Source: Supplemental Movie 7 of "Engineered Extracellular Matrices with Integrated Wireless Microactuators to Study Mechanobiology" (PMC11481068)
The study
The authors build suspended networks of electrospun methacrylated dextran (DexMA) fibres as an artificial extracellular matrix, glue small magnetic actuators into them, and rotate these with an external magnetic field to deform the fibres while filming cells. A computer model of the network estimates deformations and stresses.

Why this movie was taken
It belongs to the cell migration experiments, as a close view of a single NIH-3T3 mouse fibroblast on fibres coated with the cell-adhesive peptide RGD. The image is a single greyscale panel of transmitted light, apparently phase contrast; there is no fluorescent marker. The thin lines are taken to be the DexMA fibres. No actuator is labelled in the view, and it is not stated whether this network was actuated. Scale bar 5 µm. There are 9 frames and no printed clock; the methods give one image every 15 min for 6 h for migration imaging, but the interval of this clip is not stated.

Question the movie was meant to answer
How does a fibroblast move on the fibre network, and do the fibres around it change as it does so?

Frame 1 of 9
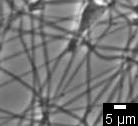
A fibroblast is gripping a suspended web of DexMA fibres, and the web is both its only foothold and a soft structure it can pull out of shape. The dextran backbone offers cells little to bind, so adhesion should run mainly through integrins that recognise the coupled RGD peptide. In fibroblasts generally, integrins link through talin and vinculin to actin, actin polymerisation pushes protrusions along a fibre, and myosin II pulls on the adhesions. On stiff glass that pull moves the cell body; here it can also reel in, bend or bundle fibres.

The cell is the broad dark body with a bright phase edge, narrowing toward a fibre junction. The study's wider Movie 6 contains this same view: its actuator turned once, more than four hours earlier, and has been held since, so the web is already strained. Frames are 5 min apart. Lengths here follow this clip's bar; Movie 6's bar would make them about 1.5 times longer. Other fibroblasts lie just outside, one between the dense side node and the well rim and others above and below. The lower convergence, where a long fibre is kinked, may therefore be matrix gathered by a neighbour. One strand beside the junction sags and probably carries little load.

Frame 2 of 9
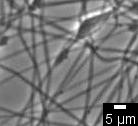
The fibroblast is advancing along the fibres by extending a process ahead of its body. A thick, dark swelling beside the junction has shifted about 6 µm down a fibre and lengthened, still joined to the body by a thin neck. It is probably the protrusion's leading end, so part of what I called a fibre junction was likely cell. Meanwhile the body has drawn in from the top, uncovering a fibre there, and become a tilted spindle; in the wider movie, a long arm that reached up beyond this view has let go. Actin-driven extension in front and myosin II contraction behind would explain this pairing.

The matrix is rearranging too. One fibre that ran to the swelling now seems to meet the neighbouring junction, as if released and swung across. The lower node has loosened, and the long fibre kinked there runs nearly straight, as it did before this clip began, so that pull was brief and elastic. Shifted traction by this cell or the neighbour below could do this. The well rim stays still and the actuator keeps its angle, so stage shift and actuator rotation are unlikely causes. The sagging strand remains slack.

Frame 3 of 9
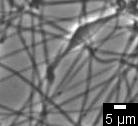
The fibroblast continues to advance by stretching out, with its front moving faster than its body. The leading swelling has travelled another 8 µm or so and reached a crossing fibre, where it has turned to lie along that fibre's steeper axis. This suggests contact guidance, the front probably making new RGD–integrin adhesions there. The thin neck is now a thick, continuous taper, which strengthens the view that the swelling belongs to the cell; cytoplasm has probably followed the protrusion. The body has slid forward while the tail stays drawn out to its upper attachment, so the cell has lengthened. Protrusion is outpacing rear release, and tension has probably risen along the cell.

The matrix responds little. Fibres shift by about 1–2 µm, mostly as a slight common rotation. The well rim does not move, so the web itself is turning slightly, probably under the summed pull of several cells rather than by a local tug at this front. The sagging strand stays slack, and no fibres are clearly gathered at the new front.

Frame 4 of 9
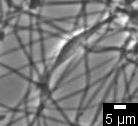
The fibroblast is now both moving its body and bending its matrix. The body has slid about 8–10 µm along the stretched cell into the forward taper, as if catching up with the front, which has gained roughly 6 µm and now overlaps a fibre crossing. The tail has thinned to a taut strand still held at its upper anchorage. Myosin II contraction probably drives this, loading the rear adhesions.

At the crossing, a long fibre that ran nearly straight is now kinked about 3 µm toward the cell, more than neighbouring fibres shift. This is the best evidence so far of local pulling, probably through new RGD–integrin adhesions linked to contracting actin.

A second cell is pulling as well. A dark process of the neighbouring fibroblast reaches in past the tail's anchorage, and fibres below it shift about 2 µm toward that cell. The sagging strand, which runs to a node on that side, has lost most of its slack and lies against its neighbour as one thicker strand. The actuator has kept its angle, so the second cell is the likelier source of this tightening, though the first may add to it.

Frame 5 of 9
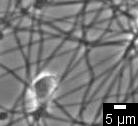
The fibroblast has released its rear and snapped into a compact shape: this is the slingshot step for which the authors made the clip. The tail is gone from its upper anchorage, leaving the fibres beneath bare, and the body has jumped about 17–20 µm to the former leading end in one 5-min interval. A thick dark front with short points now sits on the lower node, roughly 10 µm beyond the crossing it held. In other work on 3T3 cells in DexMA webs, contractile cells load the fibres, the trailing edge fails, and the matrix recoils as the body is thrown forward, within about a second (PMC6414652). The jump itself falls between frames, so whether stretched cell or stretched fibres powered it is not shown. The brighter phase halo fits a thicker, rounder body; rounding before division is less likely but not excluded.

The fibre kinked in the last frame has recoiled: both visible ends line up, although the cell hides its middle. Not every movement is recoil. Fibres on the side of the neighbouring fibroblast have moved about 4 µm toward it, bowing the fibre behind the cell outward, and the formerly sagging strand stays taut. That is probably the second cell's pull.

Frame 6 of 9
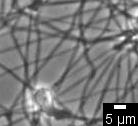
The fibroblast is spreading again and turning, starting a new step rather than staying compact. A thick, dark process about 10 µm long now lies along the fibre leading sideways from the former front, while the earlier downward front has shrunk. This suggests actin-driven protrusion has switched to another track, probably stabilised by RGD–integrin adhesions along it. The body has moved only 4–5 µm, and its weaker halo and paler interior fit flattening; an inner rounded outline with a dark spot may be the nucleus and a nucleolus. Respreading makes division rounding less likely.

Beside the body, a fibre now curves and thickens toward the trailing side, perhaps bundled by traction or still carrying a bit of cell. Farther away, fibres have shifted 2–3.5 µm toward the dense side node, against about 1 µm on the actuator's side. That node has grown darker and reshaped. It is matrix being gathered by the neighbouring fibroblast, whose broad body lies just beyond it, anchored to the well rim in the wider movie; the actuator keeps its angle.

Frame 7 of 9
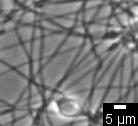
The fibroblast is completing the turn: its body has moved about 10 µm along the sideways track into the process laid down last frame. That process is now short and narrow, running to a fibre crossing that has become darker and thicker, probably because the front has gripped there. Protrusion chose the path, and myosin II contraction probably then hauled the body and its rounded inner outline, likely the nucleus, forward. A thick dark strand remains at the old downward front, either a retained rear attachment or bundled fibre.

Behind the cell, the fibre that curved toward its trailing side has straightened, but it stays almost as dark and thick as in the last frame. The bend was reversible; the bundling has not been undone.

Most of the network in view has moved 2–3 µm toward the dense side node, and about 4 µm midway between the cell and the node. The well rim is still, and fibres beyond the view toward the actuator did not follow, so this is a local pull. The node is now star-shaped with stubby dark arms that meet the neighbouring fibroblast, which is drawing the web in.

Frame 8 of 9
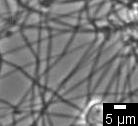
The fibroblast has carried its body another 12 µm or so to the crossing its process had gripped, completing a second protrude-then-haul cycle. Its smooth, rounded edge and strong halo suggest a thicker cell after rear release. The inner dark spot may again be a nucleolus. The thick strand at the old downward front has thinned, so it was probably at least partly a rear attachment that has now let go. Behind the body most uncovered fibres run nearly straight, but one dark, thick strand, bundled since the turn, still leads up toward the neighbouring cell's node. The cell's front lies outside the visible area.

The fibres do not share one drift. Those behind the cell have moved about 1–3 µm toward it, and the actuator, though still at nearly the same angle, has been displaced by a similar amount the same way. Fibres below the side node have instead slipped 2–4 µm back from it, while the junction above still moves toward the neighbouring fibroblast and the node's dark arms have reorganised. The neighbour probably let go of its lower fibres and kept its upper grip; this cell may be pulling too.

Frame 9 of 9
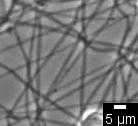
The network is springing back as the dense side node comes apart. Its dark arms and refractile clumps have largely given way to separate fibres with open gaps, leaving a smaller tangle. Fibres have moved about 3–5 µm away from it, and the nearest dark junction, if correctly matched, 6–9 µm. Two strands from that junction to the remaining tangle now curve, one sagging as if slack, and the thick strand in the fibroblast's old path has separated into thin fibres. The wider movie shows the cause: the neighbouring fibroblast beyond the node has let go of these fibres and drawn its body up and away. The well rim is still and the actuator hardly moves, so neither stage shift nor actuation explains this recoil.

The fibroblast's visible edge has moved 4–5 µm, roughly with the fibres around it, so it was probably carried by the network rather than crawling. It keeps its thick, rounded edge, and fibres still reach it. Over the movie, it advances by protrusion and hauling, with one slingshot-like jump, and most fibre distortions near it reverse, suggesting largely elastic remodelling.

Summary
An NIH-3T3 fibroblast crosses a suspended DexMA web by protrusion, stretching and a slingshot-like jump, and the web deforms and largely recovers. The clip is a crop of Movie 6 (clock 04:20–05:00), so frames are 5 min apart and the whole lasts 40 min. Lengths follow this clip's bar; Movie 6's bar would make them about 1.5 times longer. In frames 1–3 the cell extends a swollen front along a fibre while its tail stays anchored. In frame 4 the body follows and a fibre at the front kinks toward it. By frame 5 the tail has released and the body has jumped 17–20 µm into a compact shape. A second cycle follows: a sideways process (6), then the body hauled along it to a fibre crossing (7–8). RGD–integrin adhesions, actin polymerisation and myosin II probably drive this, but none is visible. Meanwhile a neighbouring fibroblast just outside the view gathers fibres into the side node (4–8), then lets go. By frame 9 they have recoiled: the strand tight in frame 5 sags again, and the fibre below its junction, bowed in 5–7, is straight, much as in frame 1.

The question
Mostly answered for movement, partly for the fibres. The fibroblast extends along a fibre, stretches, loses its rear and shifts its body in jumps (frames 2–5), then protrudes and hauls again (6–8). This fits the slingshot mode described in similar DexMA webs, in which trailing-edge failure releases stored matrix stretch (PMC6414652), but at 5 min per frame the recoil itself is not seen. Nearby fibres change: one kinks at the front in frame 4 and straightens, and a strand beside the cell thickens in frame 6, stays thick through 8 and separates by 9. The fibre kinked at the lower node in frame 1 was straight before the clip and again in frame 2. The largest deformations centre on the neighbouring cell, not this one. The well rim stays still and the actuator, turned hours earlier, keeps its angle within about 2°, so stage shift and new rotation are not the cause; focus changes and brief motion between frames remain possible.

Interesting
1. A neighbouring fibroblast loads the fibres this cell uses, then releases them, and the web returns close to its starting geometry within one frame. Fairly sure of the second cell and of elastic recovery; less sure that its pull affects this cell. Test: label membranes and fibres, then inhibit or ablate only the neighbour and follow the migrating cell.

2. The fibroblast turns onto a sideways fibre after its rear releases (frames 5–7), while the neighbour's pull grows. It might choose tracks by tension or simply by available fibres. Low confidence, from one turn. Test: tension chosen fibres with the actuator and score turns across many cells.

3. The body's largest jump coincides with tail loss (frames 4–5), but fibres behind it also move toward the neighbour, so matrix recoil and the neighbour's pull are mixed. In related webs, myosin II inhibition abolishes such jumps (PMC6414652). Moderately sure of the coincidence, unsure how much energy came from fibres rather than the cell. Test: film once a second with beads in the fibres and a paxillin reporter, cut tails by laser in isolated cells, and compare fibre and cell recoil.

